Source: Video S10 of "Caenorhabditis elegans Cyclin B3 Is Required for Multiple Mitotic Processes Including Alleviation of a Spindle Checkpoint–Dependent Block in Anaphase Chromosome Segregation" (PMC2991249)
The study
The authors deplete CYB-3, a B-type cyclin, by feeding worms double-stranded RNA, and film fertilized oocytes and one-cell embryos to test what CYB-3 does in meiosis and the first mitosis. They also deplete other proteins alone or together with CYB-3.

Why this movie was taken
It is the double depletion in a set that also includes cyb-3+control(RNAi) and mdf-1+control(RNAi) embryos. MDF-1 is the worm Mad1, a spindle assembly checkpoint protein. The film shows a one-cell embryo from a cyb-3+mdf-1(RNAi)-treated hermaphrodite of strain OD57. Red is mCherry::histone H2B (chromosomes); green is GFP::alpha-tubulin (microtubules). Single panel, both channels merged, live spinning disk confocal with 1 µm z-sections. The methods give 30 s between images for live imaging; playback is 2.5 frames/s. No clock or scale bar is visible, and the embryo's orientation is not stated for this movie.

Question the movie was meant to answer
With both CYB-3 and MDF-1 depleted, how do the chromosomes and spindle behave during the first mitosis, and with what timing?

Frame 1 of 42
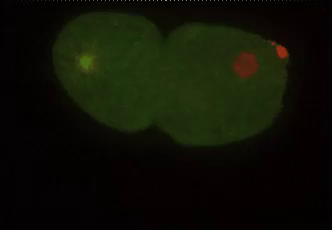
This is a *C. elegans* zygote before its first mitosis, still a single cell despite its waist. The maternal pronucleus is the round, histone-filled body beside the compact, bright histone signal at the cell edge, most likely polar bodies from completed meiosis. They make that end the probable anterior. At the opposite, presumed posterior end, GFP::tubulin marks an aster of microtubules growing from sperm-derived centrosomes. Two separate asters cannot be resolved, and I cannot make out a distinct paternal pronucleus.

The deep constriction is probably the pseudocleavage furrow, a transient contraction of cortical actomyosin that normally relaxes without dividing the cell. Normally, the pronuclei then meet, their envelopes break down, and one spindle aligns and separates both chromosome sets. Here the maternal pronucleus is still far from the aster, and its fairly even histone signal shows no resolved chromosomes, consistent with interphase to early prophase. No spindle exists yet.

CYB-3 activates CDK1, and MDF-1 helps unattached kinetochores restrain the anaphase-promoting complex. Removing both asks whether any mitotic delay or failure after CYB-3 loss is imposed by the checkpoint, or reflects a more direct need for CYB-3 in chromosome segregation. This frame precedes that test.

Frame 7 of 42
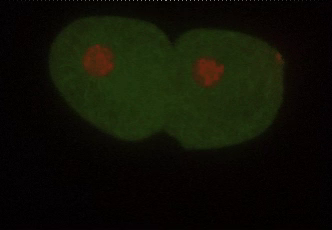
The zygote is entering prophase while the maternal pronucleus starts its migration toward the sperm-derived one. The paternal pronucleus, not distinct earlier, emerges beside the aster as a round histone-filled body, confirming that end as the probable posterior. The maternal pronucleus barely moves at first, then advances more clearly, closing roughly a third of the gap in about 3 min if frames are 30 s apart. Dynein probably pulls it along centrosomal microtubules, as known in normal zygotes. The single aster signal disappears, most likely because the centrosomes moved out of the imaged plane, perhaps while separating around the paternal pronucleus, rather than because microtubules were lost.

Histone signal in both pronuclei turns from smooth to clumpy, so chromosomes are condensing before the pronuclei meet, as in normal embryos. Condensation and early migration therefore begin in this doubly depleted embryo, perhaps driven by other cyclins or residual CYB-3. The furrow persists, and no spindle has formed, so the checkpoint question remains untested.

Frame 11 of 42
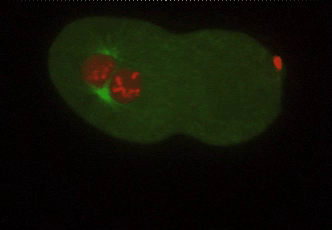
The maternal pronucleus completes its migration and meets the paternal one in the presumed posterior half, closing the remaining gap at a nearly steady pace in about 1.5 min, assuming 30 s frames. This speed fits dynein hauling it along astral microtubules. GFP::tubulin now marks two asters on opposite sides of the paternal pronucleus, one nestled in the groove between the pronuclei. This supports the earlier guess that the centrosomes had separated out of the imaged plane. Their axis lies across the cell; in normal zygotes the pronuclear complex then centres and rotates.

The maternal chromatin resolves into discrete, thick rods, while the paternal chromatin looks less condensed, through either a real lag or focal depth. Unincorporated histone still fills both round pronuclei, so their envelopes are probably largely intact. The pseudocleavage furrow relaxes, as expected of a transient contraction. Prophase thus advances without an obvious block under double depletion; the checkpoint matters only once kinetochores meet spindle microtubules.

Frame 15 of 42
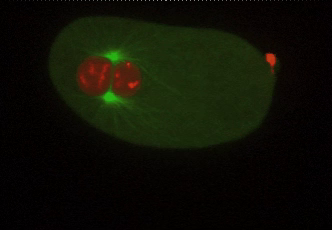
The joined pronuclei are settling around their centrosomes as the zygote moves through late prophase. Both asters now occupy the grooves at the edges of the pronuclear contact, and the maternal pronucleus swings so the two lie nearly in line with the cell's long axis. The asters brighten and send longer microtubules into the cytoplasm, probably because maturing centrosomes nucleate more of them, which suggests this step survives the double depletion.

Paternal chromatin resolves into slender threads while the maternal chromatin stays in short, thick pieces. Because this difference persists over about 2 min at the nominal interval, a real condensation lag is now more likely than focus alone. The paternal pronucleus also enlarges, and both still retain diffuse histone, so nuclear envelopes are probably intact.

The pseudocleavage furrow disappears entirely, but the complex has not moved detectably toward the cell centre and its centrosome axis remains transverse. Normal zygotes centre and rotate after meeting; whether this is a defect or just early is unclear.

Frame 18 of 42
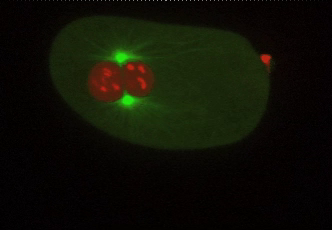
The joined pronuclei and their centrosomes have begun centring and rotating, so the transverse, posterior position in the last note was an early stage rather than a block. The complex moves toward the cell centre, covering roughly a quarter of the remaining distance in about 1.5 min at the nominal interval, slowly at first and fastest in the last step. There one aster pulls ahead toward the presumed anterior, tilting the centrosome axis by about 13° overall, and the pronuclei turn with it. In normal zygotes dynein drives this by pulling on astral microtubules; the longer fibres reaching anteriorly fit that mechanism here.

GFP::tubulin concentrates further at both centrosomes, consistent with continued maturation. Paternal chromatin shortens from threads toward compact pieces but stays thinner and dimmer than the maternal set, so its condensation lags without being blocked. The control(RNAi) embryo of this study shows a similar maternal lead, so the lag alone is not a sign of depletion. Both pronuclei still hold diffuse histone and no microtubules are visible inside, so their envelopes probably remain intact, and the checkpoint is still untested.

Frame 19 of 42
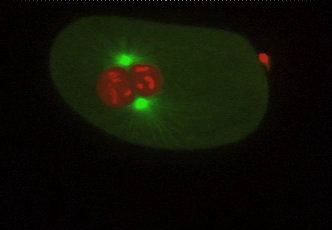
The joined pronuclei are now centring and rotating faster, moving as one rigid unit with their centrosomes. In this single interval the complex advances toward the presumed anterior by about 4% of the cell's length, and the centrosome axis turns roughly another 10°. The leading aster travels more than twice as far as its partner, and the line through the pronuclei swings by about the same angle, so the centrosomes are still firmly attached to the nuclear envelopes. Unequal dynein pulling on the two asters' microtubules probably generates this torque. The axis remains mostly transverse, so most of the rotation is still to come.

Maternal chromosomes appear as thick, curved rods. The paternal chromatin's streaky look probably reflects movement or a new focal plane rather than decondensation. Both pronuclei retain diffuse histone with sharp outlines and exclude microtubules, consistent with intact envelopes. Kinetochores have therefore probably not met spindle microtubules yet.

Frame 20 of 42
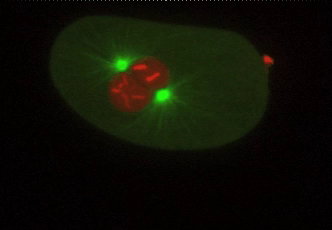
The zygote rotates its centrosome-pronuclear complex much faster while centring continues. The centrosome axis turns roughly 32° in this single interval, nearly three times the previous step, and now lies within about 30° of the cell's long axis. The complex advances only about another 4% of the cell's length, so the acceleration is mainly in rotation. The leading aster sweeps toward the presumed anterior while its partner shifts slightly toward the posterior. Opposed dynein pulling on the two asters' microtubules would produce this torque, and long fibres from the rear aster toward the posterior cortex fit that. The pronuclei swing with the asters, still tethered to them.

Paternal chromatin shows separate thin rods, supporting movement or focus as the cause of its earlier streakiness. These rods remain thinner and dimmer than the maternal ones, so the condensation lag continues. Diffuse histone still fills both pronuclei, and no microtubules appear inside; the envelopes are probably intact and spindle assembly has not begun.

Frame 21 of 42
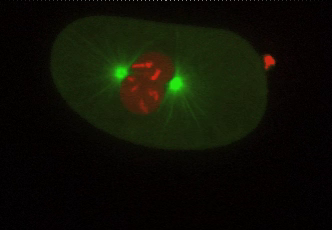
The zygote nearly finishes rotating, bringing its centrosomes almost into line with the cell's long axis, which a longitudinal spindle requires. The axis turns about another 25°, a little slower than in the last step. The anterior aster moves about twice as far as its partner, and the pronuclei turn by the same angle, so they remain tethered. The complex also advances about 3% of cell length, leaving it just posterior of centre. Dynein-dependent centring and alignment therefore probably work despite the double depletion.

The dark seam between the pronuclei fades and their diffuse histone looks continuous, perhaps because the apposed envelopes are starting to open, although their rotation through the focal plane could also hide it. Paternal chromosomes now appear as shorter, thicker pieces, closer to the maternal ones, so condensation is still progressing. Diffuse histone remains confined and no microtubule fibres are visible among the chromosomes, so full envelope breakdown and spindle assembly are not yet evident.

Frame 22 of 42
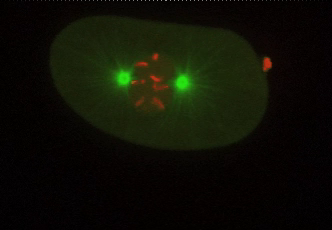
The zygote has begun nuclear envelope breakdown, the step that opens its chromosomes to microtubules. Unincorporated histone in both pronuclei falls by about half within this interval, and GFP::tubulin, previously excluded, rises in their space to about a quarter above the cytoplasmic level. Exchange in both directions is better explained by leaky envelopes than by focus, and the excess suggests that tubulin is already gathering where the spindle will form. The pronuclear outlines remain faintly visible and some histone is still held inside, so breakdown is partial; in normal zygotes, lamina and membrane remnants persist into mitosis.

The chromosomes from both pronuclei remain scattered as separate rods, without a metaphase plate. One beside the posterior aster overlaps tubulin signal, perhaps an early microtubule contact, but no organised spindle is visible between the poles. Both centrosomes carry dense halos of microtubules, and their axis turns another 7° or so, now almost longitudinal.

CDK1 activity is therefore sufficient to trigger breakdown despite the double depletion. Breakdown gives a natural zero for timing: kinetochore attachment, and any need for MDF-1, begins from here.

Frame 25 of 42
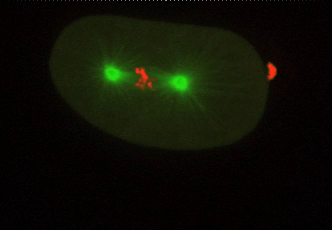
The zygote is building its first spindle and gathering the chromosomes between the poles, about 1.5 min after envelope breakdown at the nominal interval. At first the chromosomes line the edge of the old pronuclear space, which fills with tubulin; they then crowd inward as that space flattens, and finally form one compact cluster near the spindle midzone. The shrinking envelope remnants and invading microtubules probably push them together, before kinetochores and motors refine their positions.

GFP::tubulin now extends from both centrosomes toward the chromosomes, so a bipolar spindle exists. The poles move apart by about 13%, most of it in the middle step, through spindle growth, cortical pulling or both. Over the last minute the whole spindle also moves toward the presumed posterior by about 6% of cell length, the posterior pole leading and the anterior pole following. The shift from centring to posterior displacement therefore begins before the chromosomes are aligned, probably through stronger posterior cortical pulling.

The cluster is ragged, with rods at mixed angles, so this is prometaphase rather than a tight metaphase plate. Normal zygotes may look similar at this stage, so a congression defect is not established. No sister separation is visible; the coming timing of anaphase will be the informative test.

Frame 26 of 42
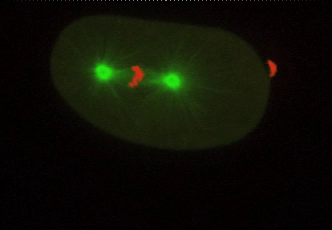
The zygote has gathered its chromosomes into a single plate-like band about 2 min after envelope breakdown at the nominal interval, while the whole spindle keeps shifting toward the presumed posterior. The loose rods and outlying piece of the previous frame merge into a narrower band roughly midway between the poles, so the chromosomes can congress despite the double depletion. The band is bent, bulging anteriorly with its ends toward the posterior pole; this could be incomplete alignment, uneven kinetochore forces or tilt.

Both poles move posteriorly by about 4% of cell length, yet the distance between them barely changes. The spindle is therefore being displaced rather than elongating, and its midpoint now lies near 40% of cell length from the posterior end. In normal zygotes, stronger dynein-dependent pulling from the posterior cortex does this, often starting before anaphase; long astral fibres here fit that mechanism. Constant length suggests that attached chromosomes and spindle microtubules are holding the poles together. No sister separation is visible, so anaphase has not begun.

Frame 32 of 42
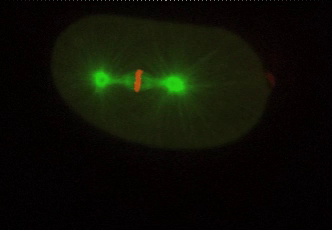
The zygote tightens its chromosomes into a true metaphase plate, then holds it without entering anaphase. The bent band is still ragged with a lagging piece for about a minute, then becomes a thin, straight plate perpendicular to the spindle, so bipolar kinetochore attachment probably works well enough for alignment. The spindle fills with microtubules and lengthens by about 6-10%. That modest stretch leaves the sisters together.

The posterior displacement is largely kept: the spindle midpoint stays at about 40-42% of cell length, creeping anteriorly by about 2% and then returning in the last step. In that step the posterior pole swings sideways by about 4% of cell length, which may mark stronger cortical pulling, though one swing is not rocking.

About 5 min after envelope breakdown at the nominal interval, anaphase is late: in the control(RNAi) and mdf-1+control films of this study, sisters separate about 3-3.5 min after breakdown. If MDF-1 is effectively depleted, the checkpoint alone may not explain this delay; slow APC activation or sister separation after CYB-3 loss is possible.

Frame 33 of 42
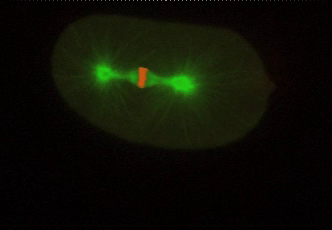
The zygote still holds its chromosomes in one plate while its spindle swings and stretches slightly. The posterior pole, displaced sideways in the last step, swings about halfway back, so the spindle is now moving to and fro across the cell. The anterior pole and plate advance anteriorly by about 2% of cell length, with the plate still nearly midway. The poles end roughly 5% further apart than in the last frame, but only a few per cent further than just before the swing, so much of this gain is recovery rather than sustained elongation.

Cortical dynein pulling on astral microtubules probably supplies the force, and the thin microtubule bridges beside the plate suggest a spindle under tension. Growth or sliding within the spindle could also contribute.

The plate looks slightly thicker, which may be tilt, focus or the first strain between sisters; no gap is visible. At about 5.5 min after envelope breakdown at the nominal interval, cohesion may still be intact even though the poles are being pulled.

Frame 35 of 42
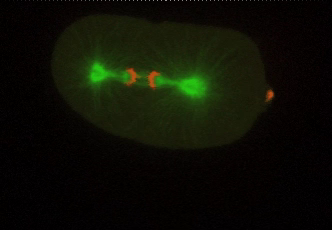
The zygote enters anaphase between about 5.5 and 6 min after envelope breakdown at the nominal interval. The single plate splits into two sister sets that move toward opposite poles together. This implies that the anaphase-promoting complex has acted, separase has cut cohesin, and most sisters are bi-oriented.

The poles separate by about 5% in the first step and 14% in the second. Chromosome-to-pole distances shorten only slightly, at onset, so later separation mainly reflects anaphase B, probably cortical dynein pulling. The posterior pole swings sideways and back again, consistent with rocking. Microtubules span the midzone, and a histone spike trails from the posterior set across much of the gap, fading toward the anterior set, probably lagging or stretched chromatin. A small cortical notch may be early furrowing.

Onset remains late, yet separation does occur, so CYB-3 is not absolutely required for it here, unless some remains. In the companion cyb-3+control film the plate is not split into two sets even some 20 min after breakdown, so losing MDF-1 probably permits this separation.

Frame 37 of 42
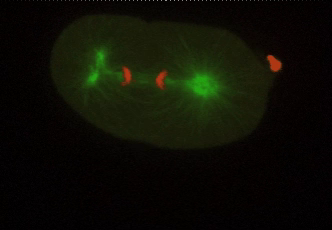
The zygote continues anaphase B, carrying two separate chromosome sets apart. The poles move apart by roughly 7% per interval, and the centre-to-centre gap between the sets grows by about two-thirds in total. The sets do not move closer to their poles by much, and the anterior set falls slightly further behind its pole, so spindle elongation does most of the work. Both sets become smoother, curved bars. The trailing histone spike thins and shortens but does not vanish: a small stub still points into the midzone from the posterior set, so some chromatin there segregates late. No continuous chromatin bridge is visible.

The posterior centrosome stretches across the cell and splits into two lobes, while the anterior aster stays round, with a dimmer centre. In normal zygotes the posterior pericentriolar material likewise deforms across the embryo's short axis after anaphase onset, while the anterior deforms more evenly and cortical pulling is stronger posteriorly [PMC5829501]; that probably happens here and supports the assigned polarity.

Midzone microtubules thin but still link the sets. The one-sided notch persists over the midzone, consistent with early furrowing, although deep ingression is not yet visible. After the late onset, segregation thus proceeds despite the double depletion.

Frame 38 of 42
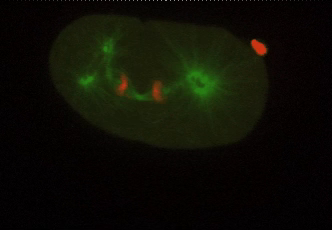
The zygote moves from anaphase B toward cytokinesis, and its spindle stops lengthening. Neither the pole-to-pole distance nor the gap between the chromosome sets grows noticeably. Instead, both sets shift sideways by about 4-5% of cell length, away from the notched cortex, while the poles do not follow, so the spindle bows. Its midzone microtubules gather into a brighter, narrow bundle curving around a microtubule-poor zone below the notch. A one-sided actomyosin furrow, largely out of focus, is probably pushing and compacting the midzone, as normal zygotes often furrow from one side first [PMC12013513]; no membrane is resolved inside the cell, so spindle buckling remains possible.

The posterior centrosome's two lobes separate by about two-thirds more, supporting centriole separation with cortical pulling. The anterior aster opens into an elongated ring, consistent with normal late-mitotic expansion and disassembly of pericentriolar material, and astral signal weakens. Chromatin looks blurrier, from focus or early decondensation. The posterior set keeps a small histone-positive stub toward the midzone, but no continuous chromatin bridge is evident, so mitotic exit seems to follow the delayed segregation.

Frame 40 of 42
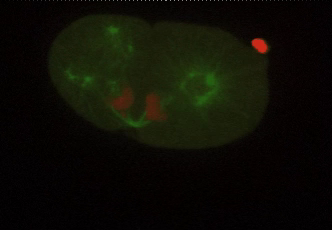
The zygote is in telophase and completing mitotic exit while its furrow drives cytokinesis. Both chromatin masses spread to nearly three times their area, dim and become more uniform while keeping about the same total histone signal, so the sister sets are decondensing, probably within re-forming nuclear envelopes. The midzone microtubules tighten into a V-shaped bundle and move about 11% of cell length toward the far cortex, where a second notch appears. The chromatin moves that way by only about 7%, which supports a one-sided furrow pressing on the midzone over free buckling.

The anterior centrosome widens into a broken ring with two brighter spots, perhaps the separating centrioles, and the posterior lobes fragment. Pericentriolar material is thus probably dispersing as CDK1 activity falls, and astral microtubules thin.

The small histone-positive stub still trails from the posterior set along the midzone bundle, so this chromatin has not rejoined its mass. About 9 min after envelope breakdown at the nominal interval, two chromatin masses are becoming daughter nuclei despite the double depletion, though membrane closure is not yet visible.

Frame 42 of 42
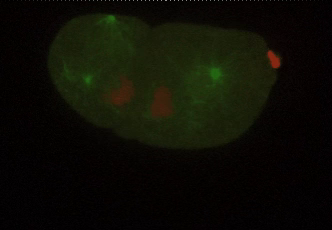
The zygote dismantles its spindle as it leaves mitosis, by about 10 min after envelope breakdown at the nominal interval. The midzone bundle first thins, then vanishes, through disassembly or loss from focus. The anterior centrosome's ring breaks up around one compact microtubule focus, probably a centriole retaining pericentriolar material; its partner is not resolved. One posterior fragment reaches the cortex, as expected if dynein pulls it there.

The two chromatin masses dim further and drift about a quarter farther apart, away from the cortex the midzone had pressed toward, consistent with release of that constraint. They remain irregular and well separated from the main centrosomal foci, so rounded daughter nuclei are not yet established. The anterior cortex bulges, carrying the polar bodies outward, perhaps under contractile pressure. The first notch broadens into a wider indentation, but the cell's width there does not shrink, and no membrane separates the masses, so completed cytokinesis is unproven.

Thus, the doubly depleted embryo separates its chromosomes, though late. In the companion cyb-3+control film the chromosomes stay mostly in one mass while the centrosomes split and the cell furrows, so MDF-1 is probably part of what blocks separation when CYB-3 is low.

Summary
The zygote joins two pronuclei, aligns one spindle and separates the sister chromatids. Times run from the first frame, assuming 30 s intervals. The pronuclei condensed their chromosomes during migration and met by about 5 min. Two asters, probably pulled by dynein, then centred and rotated them from about 8 to 10 min. Envelope breakdown began at about 10.5 min and let tubulin in. Microtubules gathered the chromosomes into a ragged cluster by 12 min, as the spindle moved toward the posterior, and into a straight metaphase plate by about 14 min. The plate was held while the spindle lengthened modestly and its posterior pole swung from side to side. Anaphase began between 16 and 16.5 min, about 5.5-6 min after breakdown, against about 3 min in the study's control(RNAi) film. Spindle elongation did most of the separating. The posterior centrosome then split, the midzone bundled and bowed away from a one-sided furrow, and the chromatin decondensed by about 19.5 min. By 20.5 min the spindle was largely dismantled, but no membrane was seen separating the two chromatin masses.

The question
With both proteins targeted, chromosomes align (frames 25-32) and sisters separate into two sets (frames 34-37), but late: breakdown is at frame 22, frame 33 still shows one plate, and frame 34 shows two sets. The companion films give this meaning. In cyb-3+control the chromosomes align but stay mostly in one mass for some 20 min after breakdown, while centrosomes split and the cell furrows; only small fragments leave. In mdf-1+control, sisters separate about 3-3.5 min after breakdown. Losing MDF-1 therefore probably permits the separation that CYB-3 loss alone prevents, so the block is largely checkpoint-dependent. Two other films agree: a cyb-3+mdf-1 embryo with labelled dynein separates after about 5.5-6.5 min, and a cyb-3+san-1 embryo, lacking a different checkpoint protein, after about 6.5 min. The remaining delay of roughly 2.5-3 min suggests that CYB-3 also speeds anaphase by a checkpoint-independent route, unless MDF-1 depletion was incomplete. A later paper describes the same outcome for this study: the prolonged metaphase was abolished, yet anaphase stayed delayed [PMC3411242]. Frame 42 shows mitotic exit, but not completed cytokinesis. Each condition is one or two embryos, mostly at a nominal frame interval, with no visible measure of depletion.

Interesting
1. Paternal chromosomes condensed later than maternal ones (frames 11-21). The control(RNAi) and mdf-1+control films show a maternal lead too, so the lag itself is probably normal. In the cyb-3+control film it is more extreme: the paternal pronucleus is still round and histone-filled when the maternal one has lost most of its free histone. I am fairly sure of these observations, but not that CYB-3 loss causes the difference. Test: score condensation and envelope breakdown of both pronuclei in full z-stacks of control, single and double depletions, with a replication marker.

2. The decondensing masses ended far from the main centrosomal foci (frame 42), whereas daughter nuclei in the control film lie closer to their asters. Spindle elongation was not unusual: about 1.5 min after separation the poles were 0.47 of cell length apart, against 0.44-0.46 in control and mdf-1+control. Weak chromosome-to-pole connections are possible, but furrow pressure on the bowed midzone or early centrosome breakup could explain it. I am fairly sure of the geometry, not the cause. Test: track poles and kinetochores, image the furrow membrane, and cut the midzone with a laser.

3. A histone-positive strand trailed from the posterior set at frame 35 and remained as a stub through frame 41. It could be lagging chromatin from merotelic attachment or incomplete decatenation. I am moderately sure that some chromatin lagged, less sure why, and tubulin bleed-through along the midzone limits how far it can be traced. Test: image finer z-stacks with a kinetochore marker and follow the daughter nuclei for micronuclei.

